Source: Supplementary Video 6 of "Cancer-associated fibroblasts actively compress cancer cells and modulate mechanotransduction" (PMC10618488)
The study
The authors ask how cancer-associated fibroblasts (CAFs) interact mechanically with colorectal cancer cells, using mouse tumours, tumour slices and cocultures on soft gels with force measurements.

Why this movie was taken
It tests the role of actomyosin contractility in the coculture. A patterned cluster of primary cancer cells is surrounded by CAFs, both isolated from patient-derived xenografts, on a flat collagen I-coated polyacrylamide gel containing beads. Two cocultures are shown side by side: left, blebbistatin (inhibits myosin II); right, Y-27632 (inhibits ROCK). Grey is the DIC image. Arrows are the tractions the cells exert on the gel, calculated from bead displacements; colour gives magnitude, 0 (blue) to 400 Pa (dark red). Solid red line: current contour of the CAF ring. Dashed red line: its position immediately before treatment. The clock is hh:mm, from -06:00 to 06:00; the drug is added at 00:00. The methods give one image every 30 or 60 min. Scale bar 100 µm.

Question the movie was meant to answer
Do the traction forces and the contour of the CAF ring change after myosin II or ROCK is inhibited, and if so how, and how soon?

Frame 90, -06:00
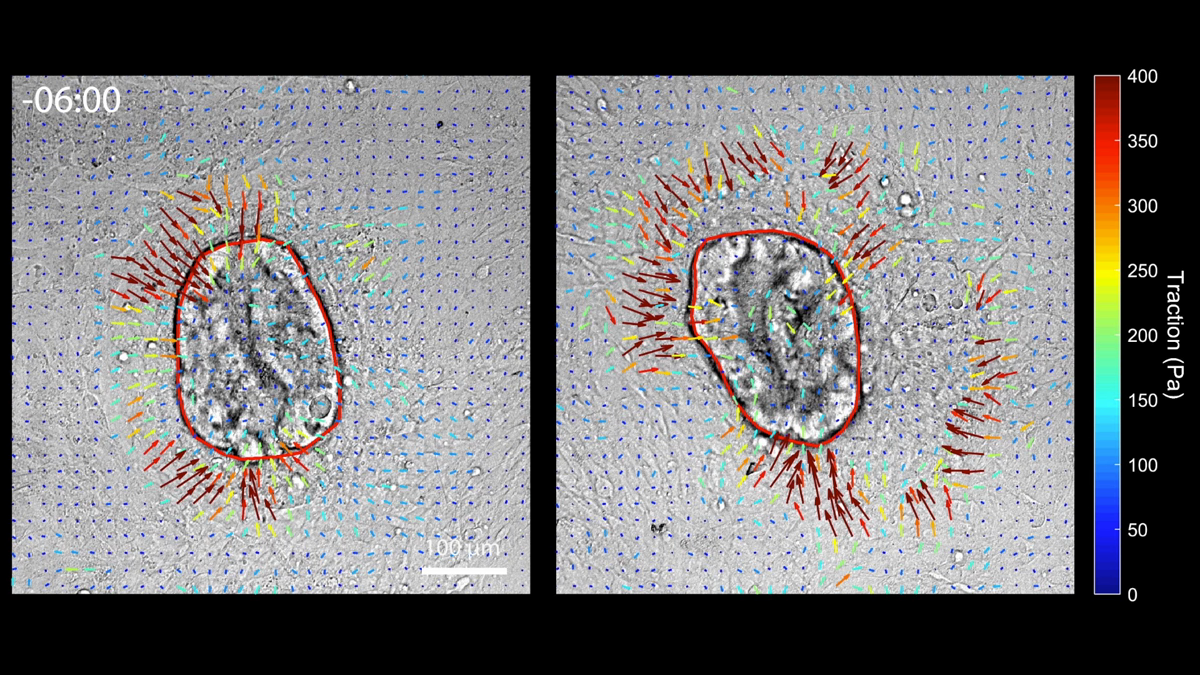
Cancer-associated fibroblasts surround each cluster of colorectal cancer cells and pull on the soft collagen-coated gel through their adhesions. In contractile fibroblasts generally, myosin II slides actin filaments to build tension, while ROCK sustains myosin activity by promoting light-chain phosphorylation and restraining its phosphatase. Blebbistatin will block the motor itself and Y-27632 the upstream kinase, testing whether the ring's force and shape need ongoing contractility.

Six hours before treatment, both cocultures are already under tension. Tractions point mostly inward, toward the cancer cells, and many reach the 400 Pa end of the scale in the surrounding fibroblast zone, whereas the gel beneath the cancer cells carries much weaker, less ordered tractions. The fibroblasts therefore appear to be the main source of force on the gel. Their pull is patchy: in the blebbistatin-designated coculture it is strongest on two flanks and weak on the opposite side. In the other, one arc of strong traction lies well away from the cluster with little traction in between, so tension is probably carried through the intervening cells to distant anchors. The cancer cells form compact, smooth-edged mounds, consistent with encircling compression, although their own cohesion could also round them. These hours provide the untreated baseline.

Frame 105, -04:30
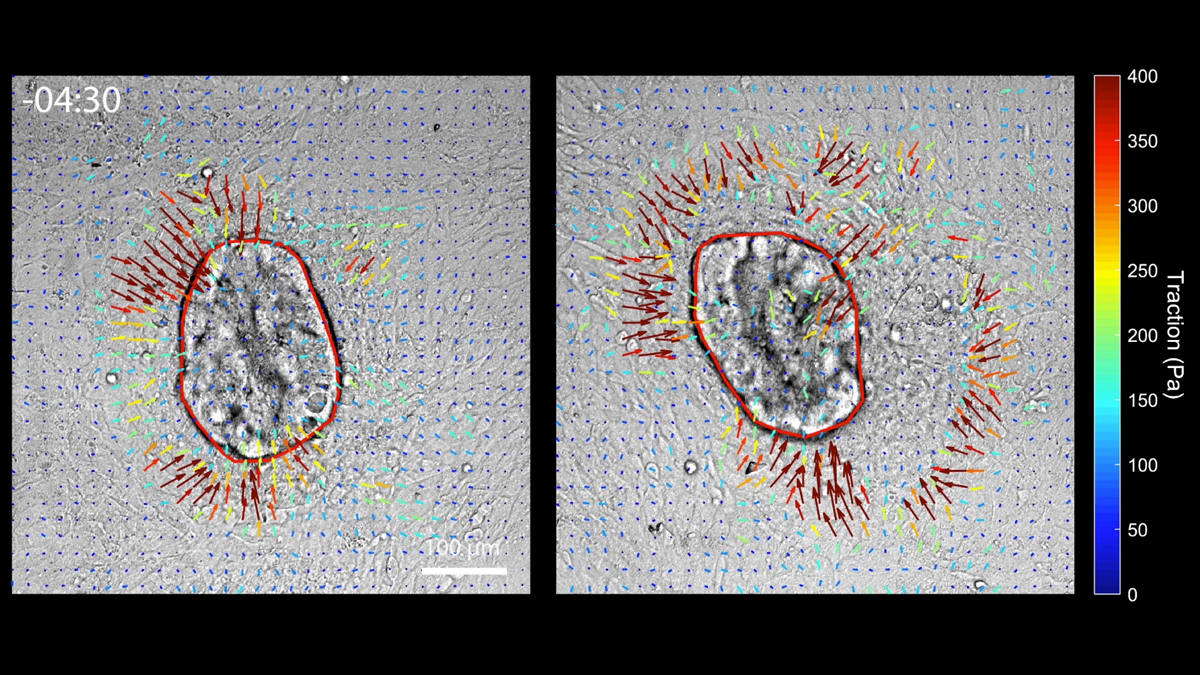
The fibroblasts hold high, inward-directed tension in both untreated cocultures, with many tractions still near 400 Pa in the same main sectors. Force that persists this long while individual arrows vary suggests that actomyosin contraction is continually renewed as adhesions turn over.

The clearest local change is in the Y-27632-designated coculture. On the flank facing the distant arc, strong traction progressively extends under the cluster margin, so the weak-traction rule beneath the cancer cells now has a local exception. Fibroblasts may have advanced adhesions under the edge, or cancer cells there may be pulling; the arrows cannot assign force to a cell type. In the blebbistatin-designated coculture, a small patch on the previously weak side strengthens.

The rings draw in slowly and unevenly. The lower end of the Y-27632-designated cluster retracts by about 10 µm, and the left and lower-left margins of the other by roughly 4 to 9 µm, while the remaining edges hardly move. Each cluster loses about 4 to 6% of its outlined area. The fibroblasts' pull is therefore slightly outweighing gel anchorage and the cancer cells' resistance, and this slow compaction is the trend a drug effect would have to reverse.

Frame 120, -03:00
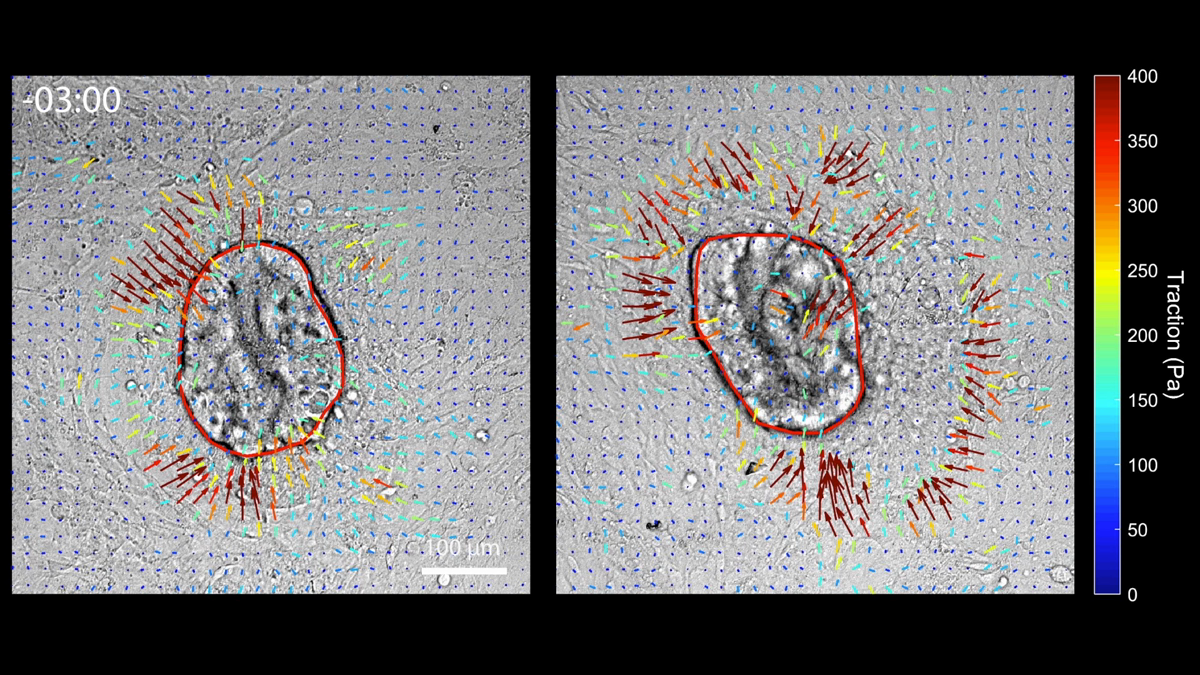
Still untreated, the fibroblasts redistribute tension around the clusters and keep compacting them slowly. In the Y-27632-designated coculture, the distant arc gains more near-400 Pa tractions as part of the opposite upper flank weakens. Load is probably shifting as individual fibroblasts pull harder, slip or remodel their adhesions, so local traction can change widely without any drug.

The strong patch beneath that cluster persists and still points inward, and by -03:00 stronger tractions deeper under the cluster point back toward it. Such a facing pair is what cells contracting between two anchor sites would produce, though the cell type remains unknown.

In the blebbistatin-designated coculture, the strongest upper flank softens modestly. The patch that strengthened on its weak side had largely faded by -04:00, so it was a transient fluctuation.

Since -06:00 this cluster has shortened from about 270 to 250 µm, much of it in this interval as its two ends approach each other by some 10 to 15 µm, and the other from about 275 to 260 µm, mostly earlier; neither narrows appreciably. The shortening follows the axis on which the strongest tractions press, as compression between the loaded flanks would produce. A drug effect should therefore be a widespread, sustained reversal of this trend.

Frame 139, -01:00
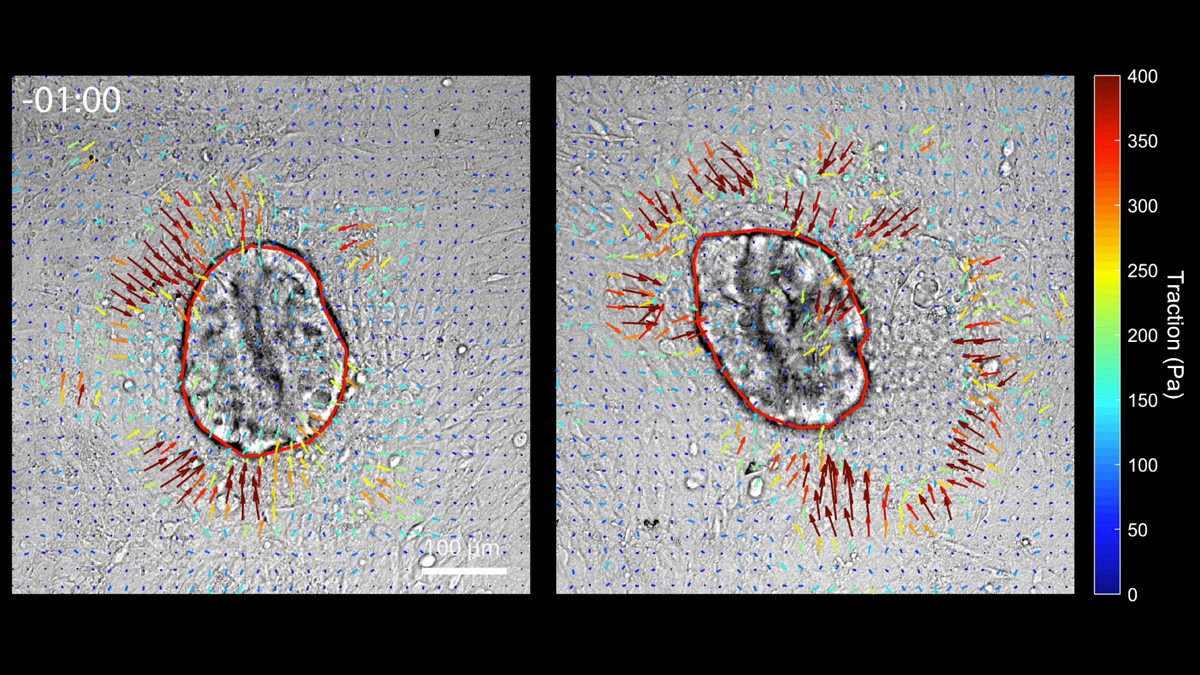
The fibroblasts remain contracted in both untreated cocultures, still pulling inward near 400 Pa in their main sectors, but the Y-27632-designated ring now yields locally. By -02:30 its margin facing the distant arc bulges outward by roughly 10 µm beside a small notch, and both persist. Cancer cells are probably expanding where the ring offers less local resistance, although a fibroblast pulling the edge outward could also produce the bulge. The notch, which reaches about 10 µm in depth, may mark a restraining strand or the meeting of two cell lobes.

Beneath this edge, the inward-pointing patch lasts but shrinks, and the tractions that face it from deeper under the cluster soften to roughly 200 to 250 Pa without disappearing. The two anchor sites therefore stay mechanically coupled while their load falls. Outside, strong tractions thin on the left flank and at the lower end, while the arc stays loaded.

In the blebbistatin-designated coculture, the weak side gains modest traction and its contour moves out by a few micrometres as the opposite margin moves in, so the outline shifts more than it shrinks. Shortening has stalled in both clusters, close to 250 and 260 µm long. The fibroblasts' pull and the cells' resistance are now nearly balanced, so a few micrometres of later opening would not by itself show a drug effect.

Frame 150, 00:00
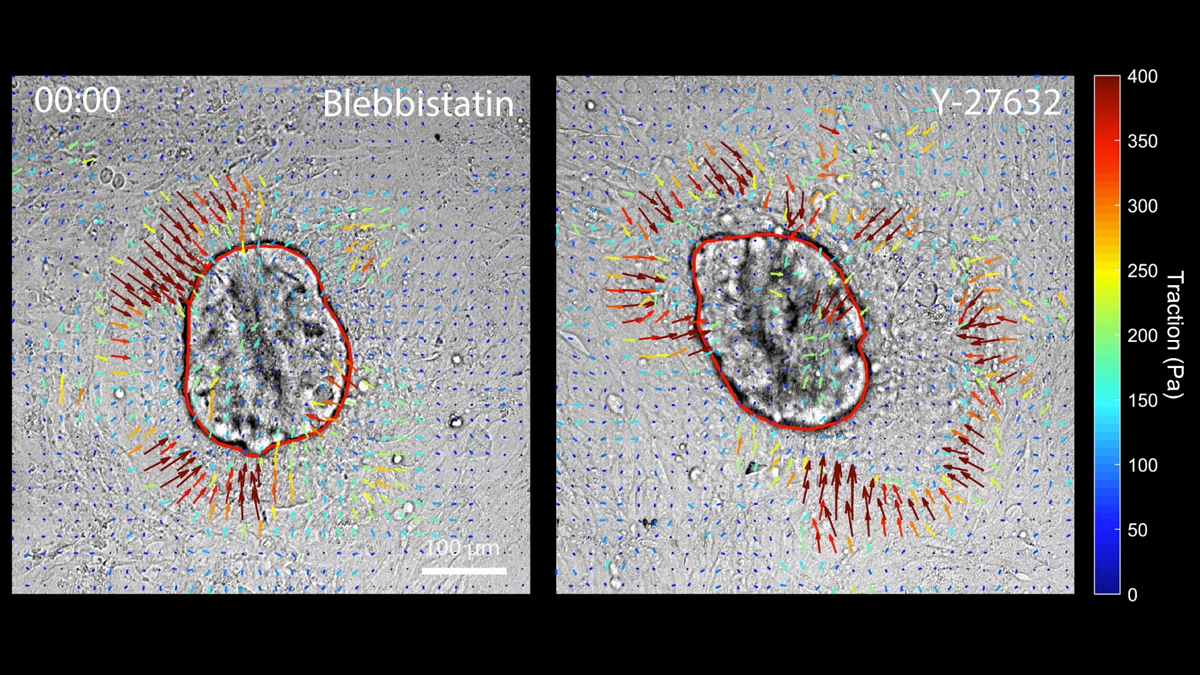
At the nominal moment of drug addition, fibroblasts in both cocultures still pull hard on the gel, with near-400 Pa inward tractions in their main sectors. This frame shows no global loss of contractility, but it cannot tell whether the image was taken just before the drug went in or too soon after for it to act. It therefore serves as the starting state.

Tension is still being shared unevenly. In the blebbistatin coculture, fibroblasts on the upper-left flank pull more strongly. In the Y-27632 coculture, some tractions above the cluster weaken while the left flank and the distant arc stay loaded, matching the earlier untreated fluctuations.

Beneath the Y-27632 cluster, the inward patch persists, and tractions of roughly 200 Pa still face it, now spread over a wider area. The load between these two sites is thus distributed over more of the cluster base rather than lost. The notch also remains, and both rings otherwise shift by only a few micrometres.

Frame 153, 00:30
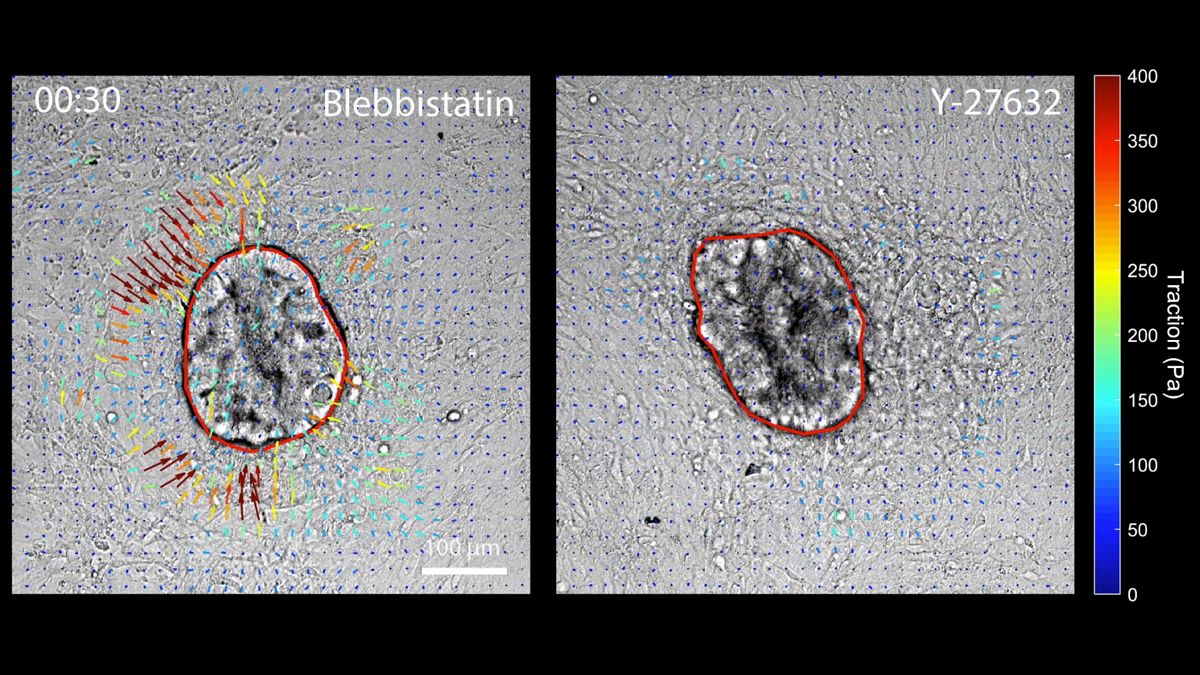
ROCK inhibition has collapsed the fibroblasts' pull on the gel within one 30-minute interval. In the Y-27632 coculture, near-400 Pa tractions disappear from every loaded sector, including the distant arc and the facing pair beneath the cluster, leaving mostly values below about 150 Pa. So broad a loss far exceeds the patchy baseline fluctuations. Myosin light chains are probably being dephosphorylated faster than other kinases can replace the phosphate. The surrounding fibroblasts change form in the same interval, from smooth and flat to lumpy and sharply outlined in the DIC relief. Other adherent cells given Y-27632 likewise shrink and retract as they lose stress fibres and focal adhesions within an hour (PMC3144732). Weak tractions along the former arc suggest that some adhesion remains under low tension.

The ring has barely responded: its ends move out by about 5 µm and the notch softens. Force therefore falls before any clear opening, perhaps because the compacted cancer cells relax slowly.

In the blebbistatin coculture, fibroblasts have about a third fewer near-400 Pa tractions, yet their relief is unchanged and the ring tightens slightly, its right side drawing in by some 6 to 8 µm. The weakening may be the first inhibition or a disturbance during addition; a contour still closing suggests that myosin II is not yet effectively blocked.

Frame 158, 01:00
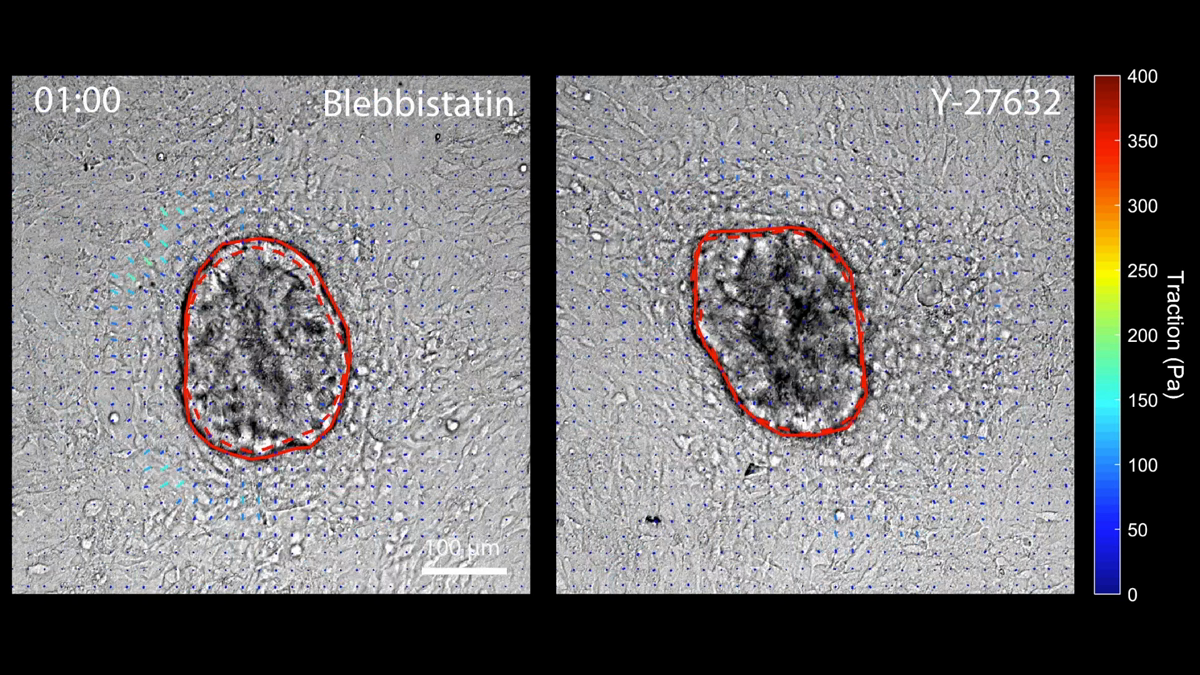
Myosin II inhibition has now released the blebbistatin coculture as well: between 00:30 and 01:00 its fibroblasts lose nearly all their pull. Tractions near 400 Pa fall mostly below 100 Pa, leaving about 150 to 200 Pa on the formerly strong left flanks. The fibroblasts turn lumpy and sharply outlined in the same interval, as those under ROCK inhibition did by 00:30, so loss of force and of flattened shape go together. Blebbistatin generally holds myosin in a state that binds actin weakly (PMC6050972), so the residual pull may come from uninhibited motors or passive cell tension.

The dashed pre-treatment outline matches the 00:30 contour in both cocultures. Blebbistatin may therefore have been added only after that image, and its apparent lag need not reflect slower uptake. ROCK-inhibited tractions had already collapsed in the 00:30 image, so the clock fixes addition to no better than about one interval.

The blebbistatin ring opens by roughly 10 to 13 µm at the top, upper right and lower margins but hardly along the left; nearly half of this undoes the tightening seen at 00:30. The cancer cells are probably recoiling from compression, though inhibited cancer cells could also spread. Under ROCK inhibition, tractions fade further and the notch disappears, but the ring opens by only about 5 to 7 µm at the top and less elsewhere. Its load was partly on distant anchors, so less may have compressed the cluster directly.

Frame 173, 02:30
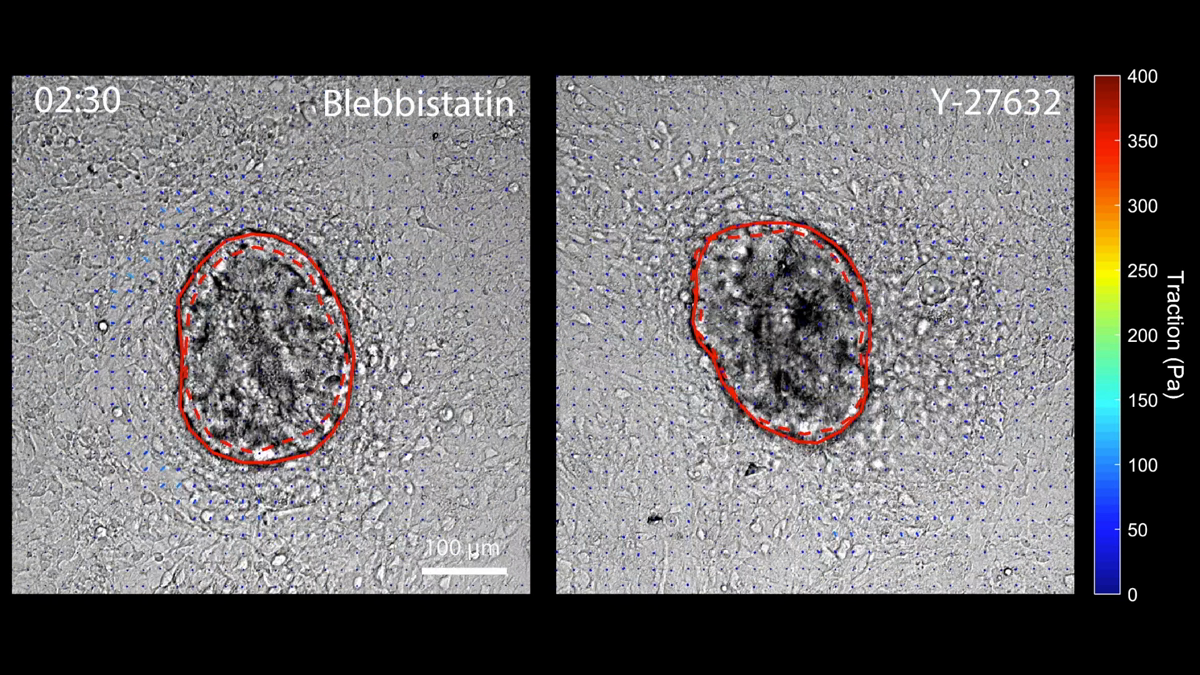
Both rings keep opening after the fibroblasts have lost nearly all their pull. In the blebbistatin coculture, the residual left-flank tractions fall to about 100 Pa or less, while the margin moves out another 5 to 8 µm in most directions, now including the left. Polyacrylamide gel is mostly elastic, so its recoil should have followed the traction loss closely. This slower opening weakens gel relaxation as the main cause and favours gradual relaxation of the compacted cancer cells, although cell spreading or passive yielding of the fibroblast ring could contribute.

Under ROCK inhibition, tractions stay very low and the ring opens by roughly 5 to 10 µm at the top, right and lower end, but hardly along the lower left. The arc-facing notch returns briefly at 01:30, then smooths, so its disappearance at 01:00 was not final. My idea that weak direct compression explained the limited opening now looks less convincing: much of the response was simply delayed.

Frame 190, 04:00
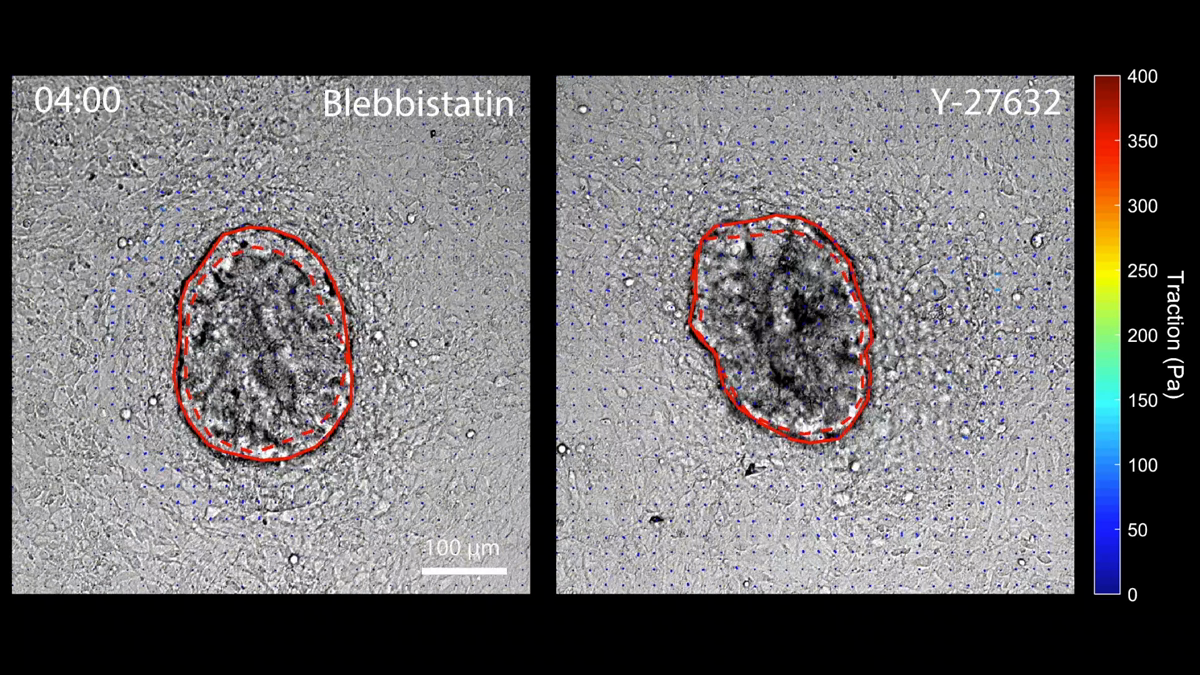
The fibroblasts remain slack, and opening of both rings slows and becomes uneven. In the blebbistatin coculture, the last left-flank tractions sink below about 100 Pa; the top margin advances roughly another 8 µm while the sides and lower end hardly move. This slowing fits compacted cancer cells that have already released most of their stored compression. The continued advance at the top may reflect local cell spreading or weaker passive resistance there.

Under ROCK inhibition, the top also moves out by about 8 µm, but the lower end shows little net gain. The arc-facing notch reappears by 03:30 and stays, opposite a deepening indentation on the other flank, giving the cluster a waist. Because this shape develops with almost no traction, an actively contracting strand is unlikely to be cutting the notch; two cancer-cell lobes relaxing separately, or a passive band, fit better. A few arc tractions reach about 100 Pa, too faint to show recovered contractility.

